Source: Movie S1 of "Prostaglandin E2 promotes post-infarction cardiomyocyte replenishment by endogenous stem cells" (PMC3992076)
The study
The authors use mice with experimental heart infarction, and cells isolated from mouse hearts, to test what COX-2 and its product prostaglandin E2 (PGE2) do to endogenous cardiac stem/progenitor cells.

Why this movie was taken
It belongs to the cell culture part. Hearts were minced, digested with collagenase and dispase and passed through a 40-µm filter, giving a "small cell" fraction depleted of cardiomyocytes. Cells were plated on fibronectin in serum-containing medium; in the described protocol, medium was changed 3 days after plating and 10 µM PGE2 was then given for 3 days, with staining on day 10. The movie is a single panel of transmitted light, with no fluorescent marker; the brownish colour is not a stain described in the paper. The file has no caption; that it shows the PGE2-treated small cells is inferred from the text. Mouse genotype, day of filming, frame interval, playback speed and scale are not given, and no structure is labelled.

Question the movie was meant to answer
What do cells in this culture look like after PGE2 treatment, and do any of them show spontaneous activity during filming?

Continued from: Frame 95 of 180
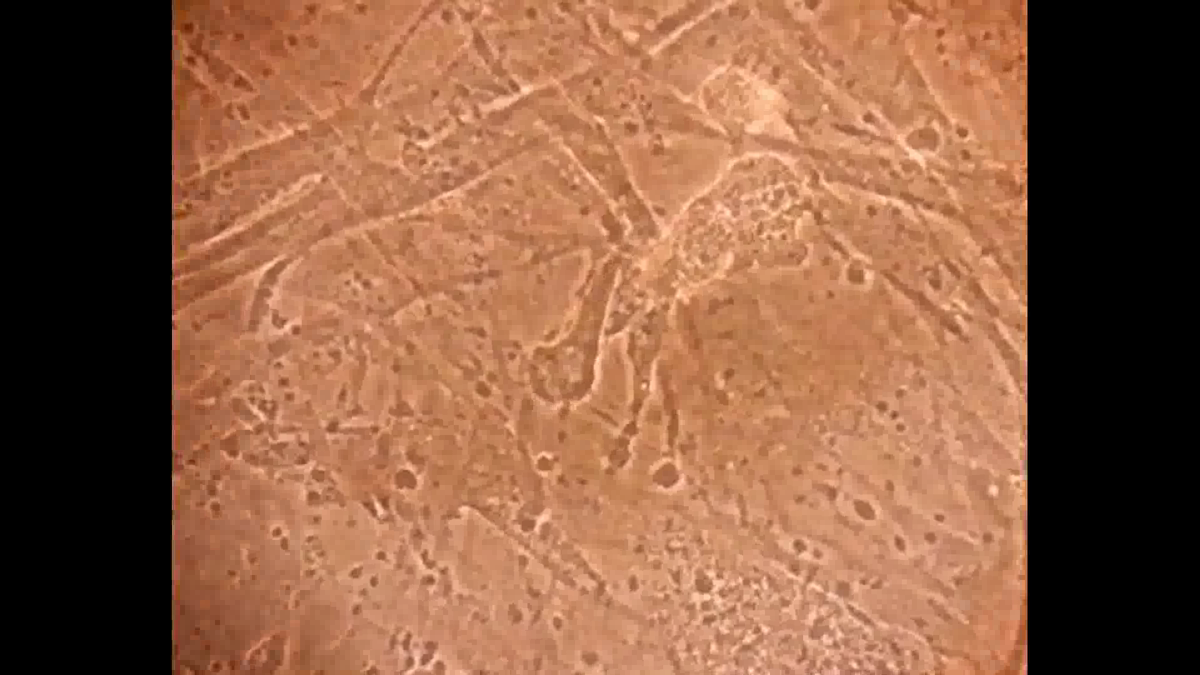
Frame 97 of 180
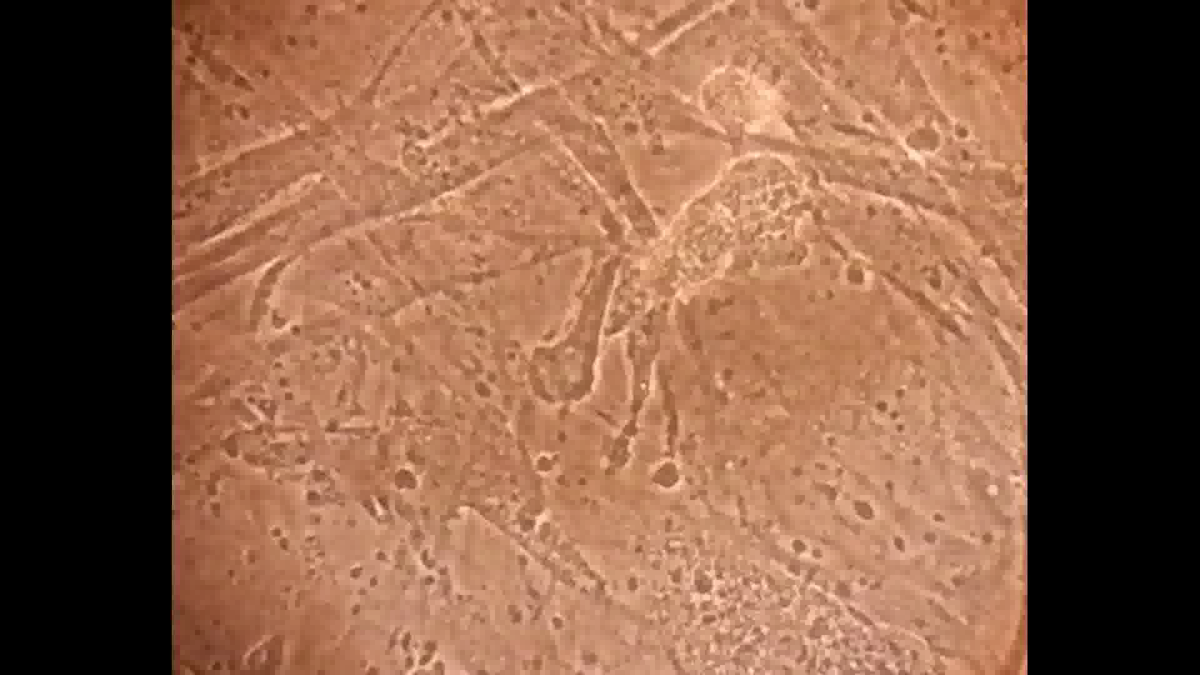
The bulb-ended cell is at rest over these two frame steps, after its sixth beat, and no other cell shortens. The strap-like cells and the short, curved cell beside them keep their outlines, crossings and spacing from the small bodies on the layer. Tone and fine texture switch across the whole layer at once, including the cell-free gaps, so this is an image-coding refresh and not a cell response.

The strap-like cells and the curved cell are a useful contrast to the beating cell. An elongated cell that contracted would be expected to shorten, straighten or drag on what it crosses, and these do not, here or during the beats seen so far. They are probably stromal cells holding steady tension against their fibronectin attachments, although quiescent muscle is not excluded.

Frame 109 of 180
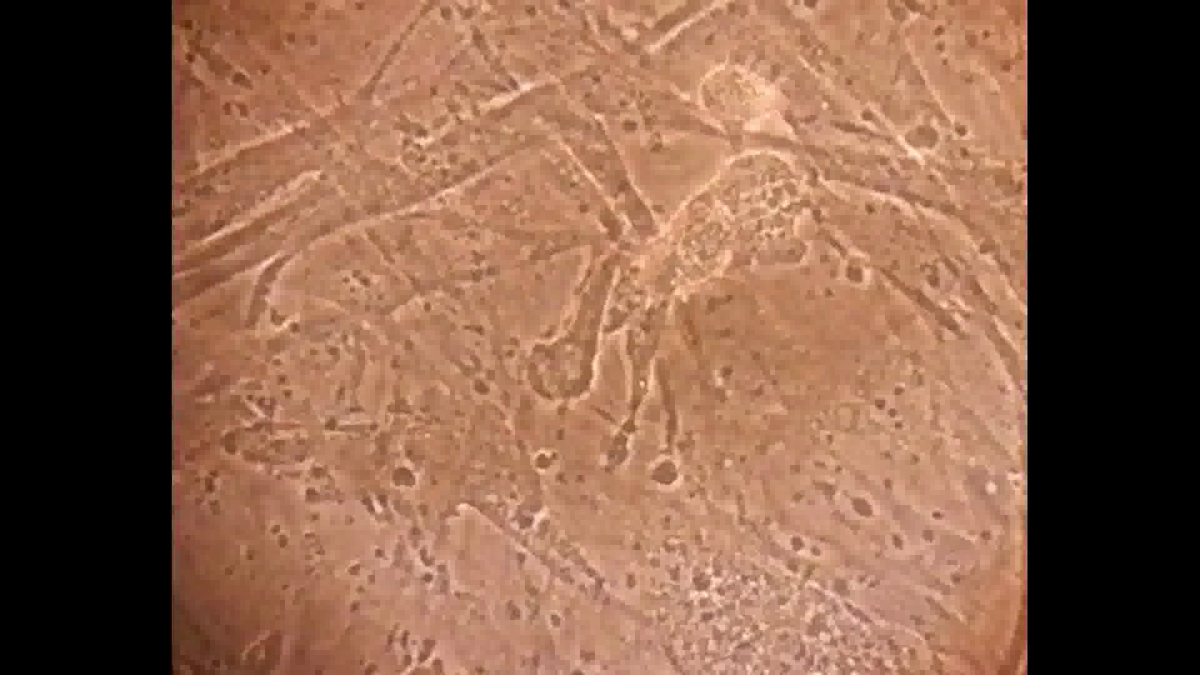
The bulb-ended cell beats a seventh time. It begins to shorten at frame 101, is about 5% shorter at frames 103–105, and is close to its resting length again by the end of the interval. The beat starts 15 frames after the previous one, so the faster firing seen just before has eased.

The beat pulls on what touches the cell. Small bodies beside the bulb and just beyond its tip move slightly toward it, and the granular lobes lying against its flank and the strap-like cell meeting its upper end are drawn a little toward its middle, all in step with the beat and all returning. In cultures of atypically shaped mouse cardiomyocytes, attached cells of other types are likewise pulled along while the myocyte beats (PMC9313223). The middle of the granular body and the rounded, bright cell bordering it do not move with the beat, so the force fades within a short distance and is probably passed on passively through attachments, without those cells contracting.

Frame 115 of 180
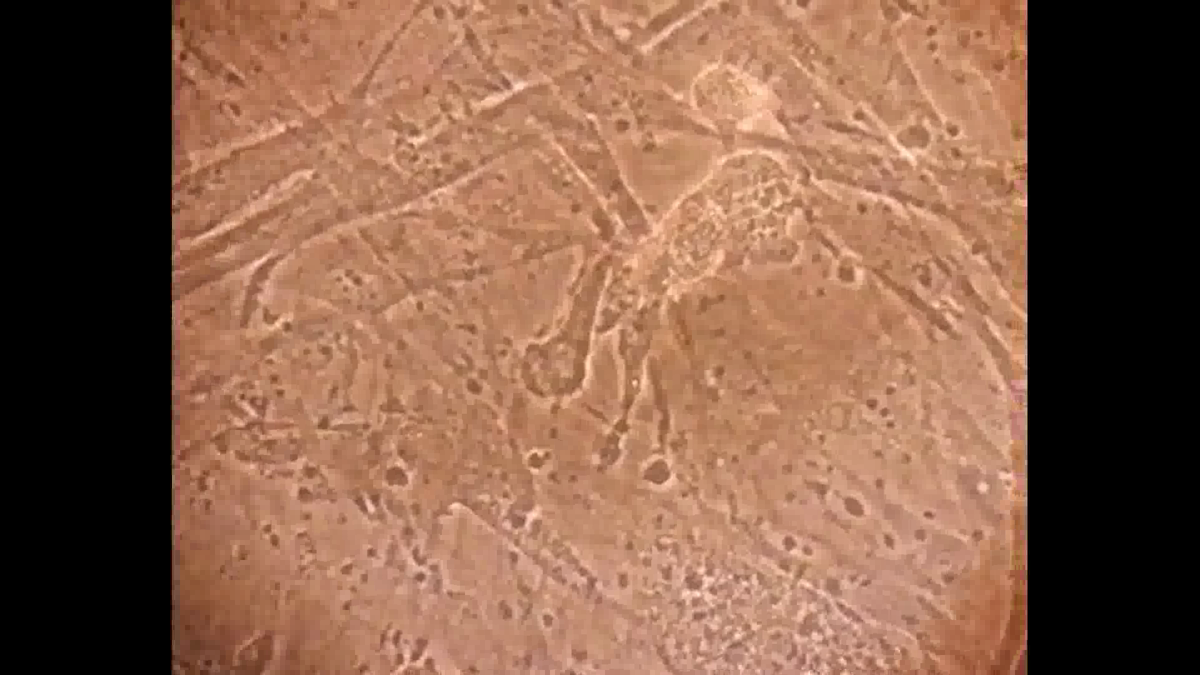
The bulb-ended cell rests for most of this interval and begins its eighth beat in the current frame. Once the sideways displacement shared by the whole layer is set aside, the bulb is already drawn inward and the opposite end is drawn toward it, by roughly a third of what earlier beats reached. The onset comes 14 frames after the last, within the range of spacings seen so far.

The rounded cell bordering the granular body keeps its place, and the separate patch of densely packed granules on the flat layer moves only with its surroundings. The patch may be a granule-rich cell, a cluster of small cells or debris, and it gives no sign of a second contractile focus. A cell beating alone in this way probably sets its own pace; if other muscle cells were well coupled to it through gap junctions, they would be expected to contract in step, and none is seen to.

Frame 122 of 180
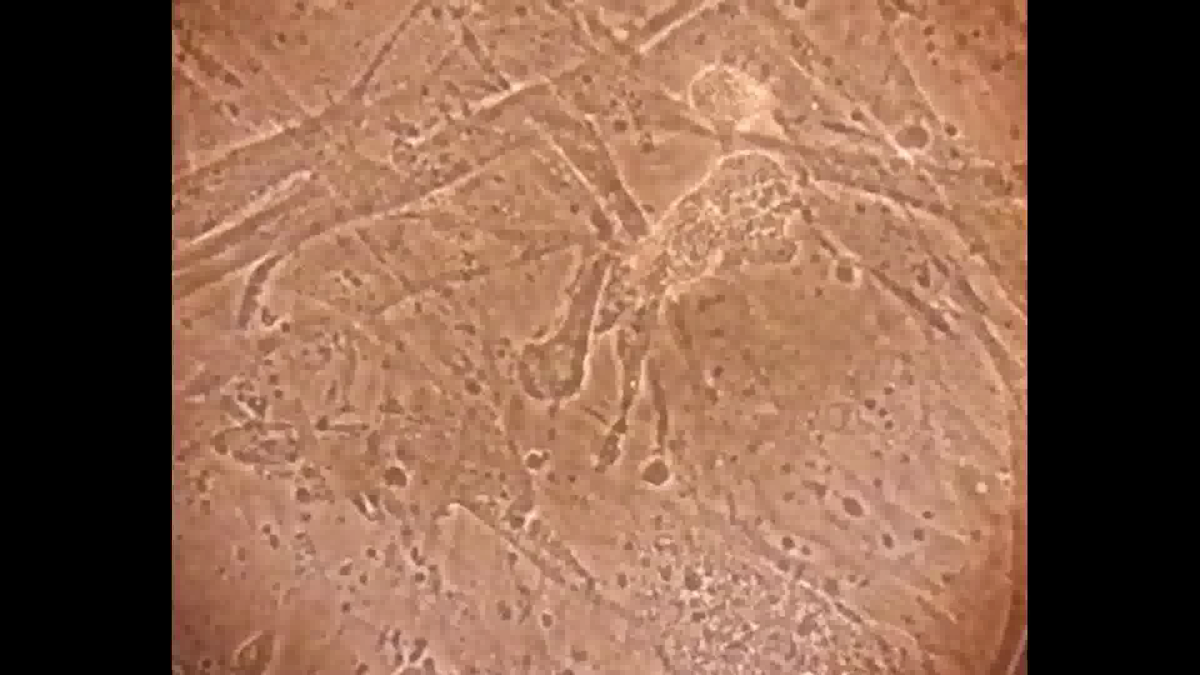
The bulb-ended cell completes its eighth beat. It shortens from the onset in the previous frame to about 6–7% below rest at frames 116–118, then lengthens again and is nearly relaxed by the current frame. Both ends once more converge on the middle of the cell and separate along the same paths, as expected if contractile filaments run along its length.

The angular, splinter-like bodies on the flat cells far from the beating cell keep their arrangement throughout. They are probably debris or remnants of damaged cells from the tissue digestion, and they would be dragged apart or together if the cell beneath them contracted. Their stillness through a full beat shows that the force does not visibly reach this part of the layer. The change in tone and sharpness near the end is an image-coding refresh.

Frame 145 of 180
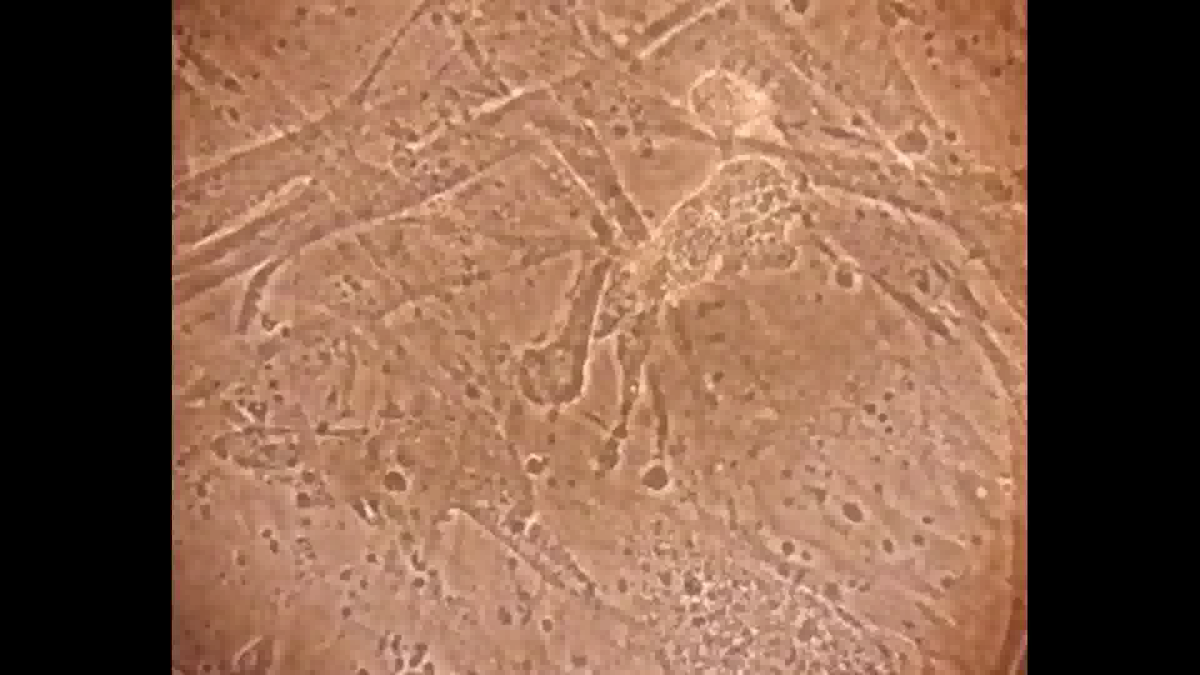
The bulb-ended cell beats a ninth time, once within this longer interval. It stays relaxed until frame 132, begins to shorten at 133, is about 5% shorter at frames 134–135, and is almost back to its resting length by frame 138. The onset comes 18 frames after the last. Between beats the cell simply holds its resting length, and the strap-like cells and the short, curved cell change only in shading and sharpness.

This cell's elongated, bulging shape, far from an adult rod-shaped myocyte, has a known parallel. Cardiomyocyte-depleted fractions of mouse heart can yield spontaneously beating, atypically shaped cardiomyocytes with protrusions and bulges, without any added inducer, although beating ones are very rare in ordinary liquid medium (PMC9313223, PMC5264617). The beating cell could be one of these, a small surviving myocyte, or a cell newly differentiated under PGE2; the movie cannot separate them.

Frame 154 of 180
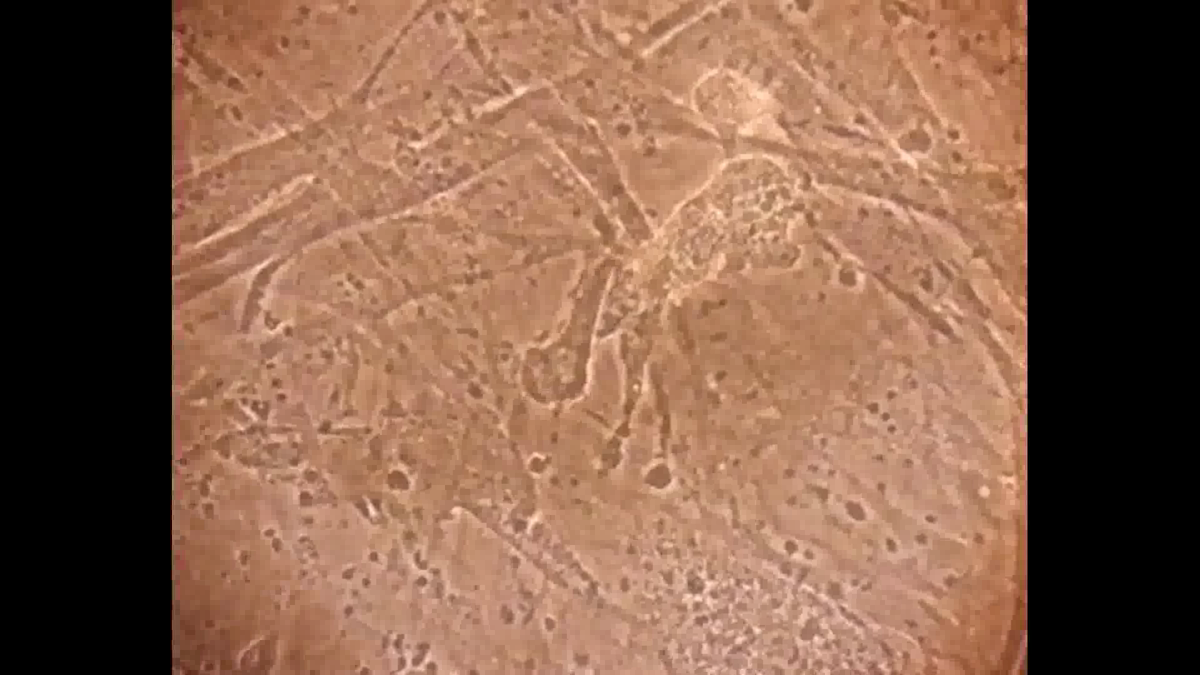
The bulb-ended cell beats a tenth time. It shortens sharply at frame 149, is about 5% shorter through frames 149–151, and is relaxing in the current frame, with roughly a sixth of the shortening still to be recovered. The slightly inward position of the bulb is therefore the tail of this beat. The onset comes 16 frames after the last. The thinner processes and the splinter-like bodies on the flat cells show only a slight drift shared by the whole layer.

The slow tail fits calcium being cleared more gradually than it was released. In pacemaking heart cells cAMP generally speeds firing, and in atypically shaped mouse cardiomyocytes the beta-agonist isoproterenol shortens the interval between spontaneous calcium transients (PMC9313223). PGE2 acting through EP2 or EP4 might do the same if it were still present, but the day of filming is unknown, and without an untreated culture the rate here cannot be tied to those receptors.

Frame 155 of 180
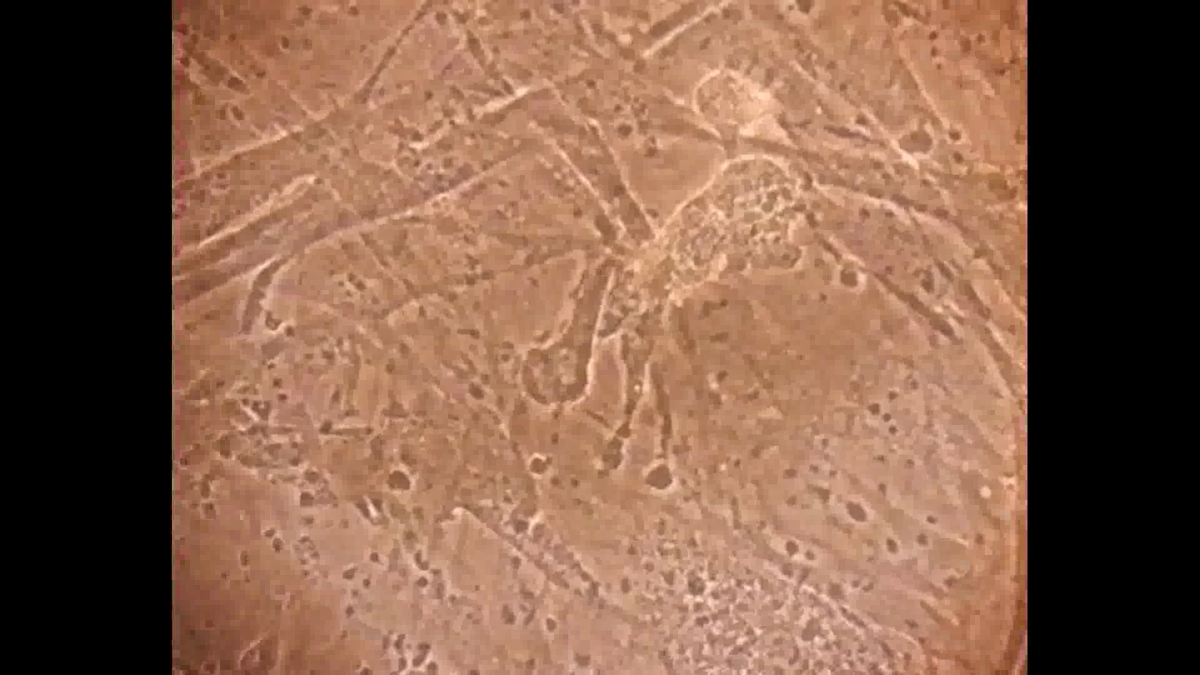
The bulb-ended cell finishes relaxing from its tenth beat: over this single frame step its two ends move slightly farther apart, to almost their resting separation. The step is very small and would mean little alone, but it continues the lengthening already under way. No other cell shortens or relaxes. The strap-like cells, the short curved cell and the dark bodies share only a very slight shift, which is the dish or camera.

The late part of relaxation is probably governed by the last calcium being removed and by passive recoil of the cell and its attachments, which brings the ends back to where they started.

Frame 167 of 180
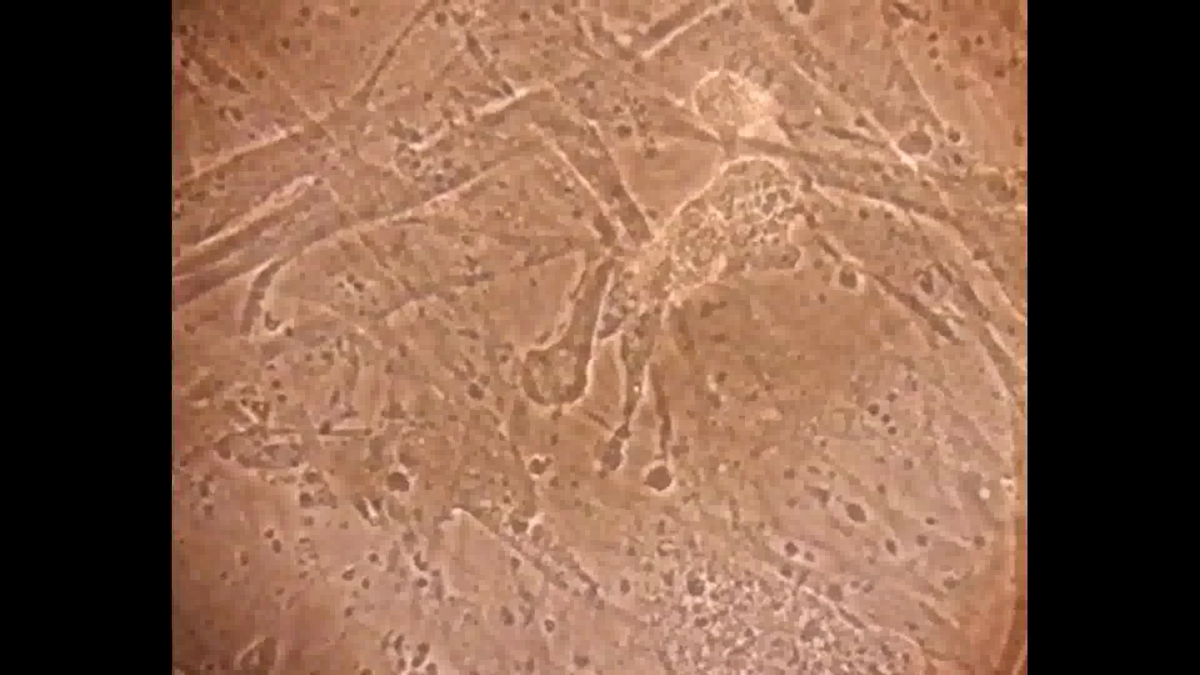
The bulb-ended cell rests through this interval. It recovers its last trace of length in the first frames, then holds its relaxed length, and no other cell shortens. The pause is among the longer ones: by the current frame 18 frames have passed since the tenth beat began. The straps and the short curved cell keep their crossings and bend.

Longer and shorter pauses alternate irregularly, which is common for a lone, spontaneously firing heart cell; in atypically shaped cardiomyocytes, irregular automaticity with bouts of marked hyperpolarisation is described (PMC9313223). The neighbours could matter too. Fibroblasts can couple electrically to myocytes through connexins (PMC12909674), which could load or depolarise the beating cell and shift its firing. Nothing here shows such coupling.

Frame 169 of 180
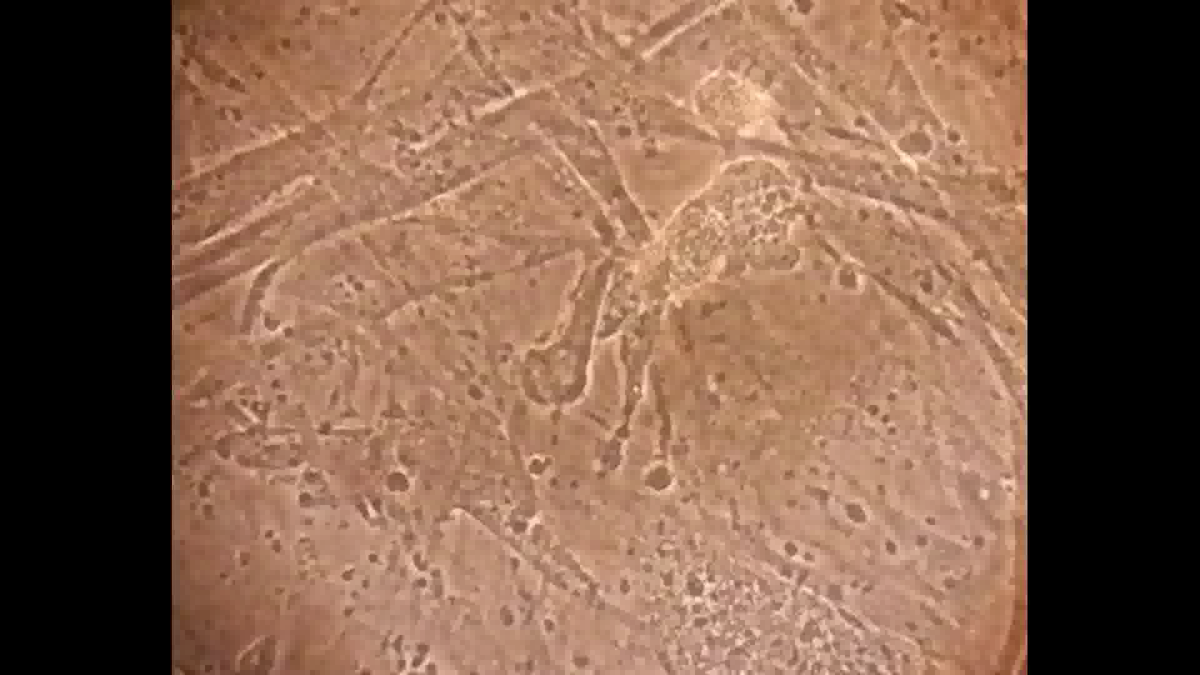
The bulb-ended cell is still relaxed over these two frame steps, and no other cell shortens. The strap-like cells keep their crossings, the short curved cell keeps its bend, and the two thinner processes beside the beating cell stay in place. The straps, the granular body and the flat layer all change in tone and fine texture together, so this is an image-coding refresh rather than a cell response.

The pause since the tenth beat now reaches 20 frames, longer than all but one of the earlier intervals. The cell has not necessarily slowed for good: its rhythm has varied about twofold throughout, and a membrane drifting slowly toward threshold would look just like this.

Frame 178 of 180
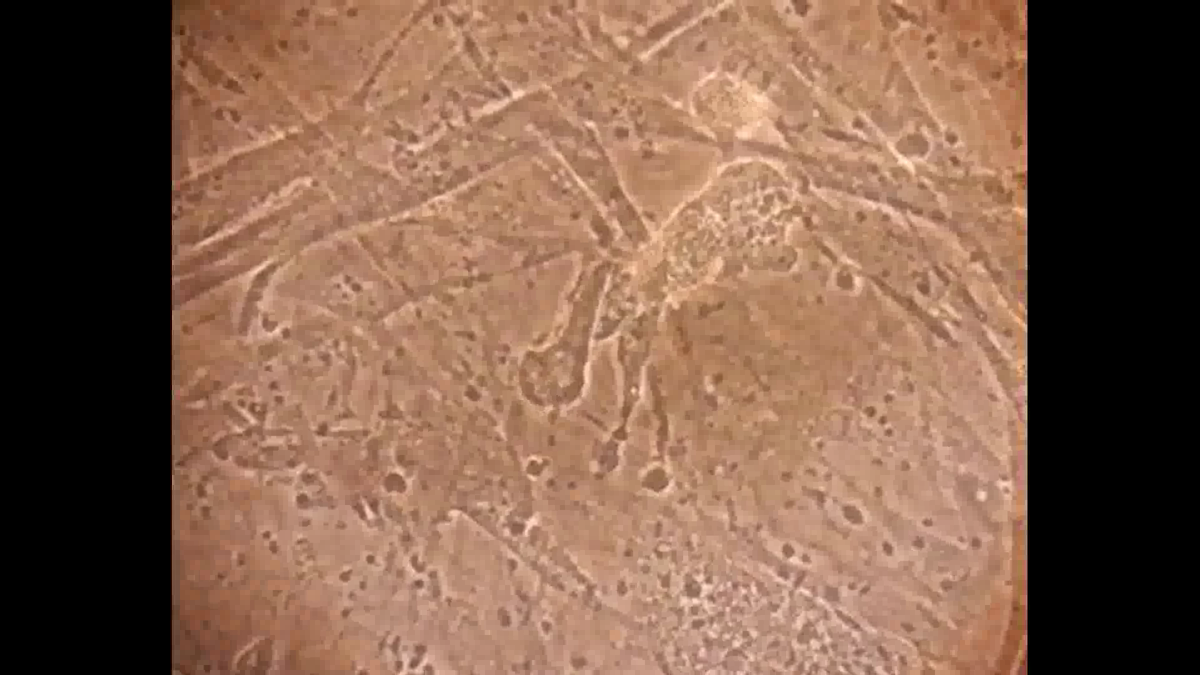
The bulb-ended cell beats an eleventh time. It begins to shorten at frame 170, is about 5% shorter near frame 172, and has relaxed by frame 176, so it is at rest in the current frame. The pause before it was 21 frames, and spacing between beats over the movie has ranged from 10 to 24 frames, averaging about 16. The cell therefore beats repeatedly but not regularly, with a similar quick shortening and slower relaxation each time.

Taken together, one elongated, bulb-ended cell behaves like spontaneously active heart muscle and tugs its immediate neighbours, while the rest of the mixed layer keeps its shape apart from a shared drift of the dish or camera. Beating supports a working cardiac-type contractile machinery. It does not show where the cell came from or that PGE2 produced it; that would need lineage tracing, sarcomere staining, calcium imaging and untreated cultures.

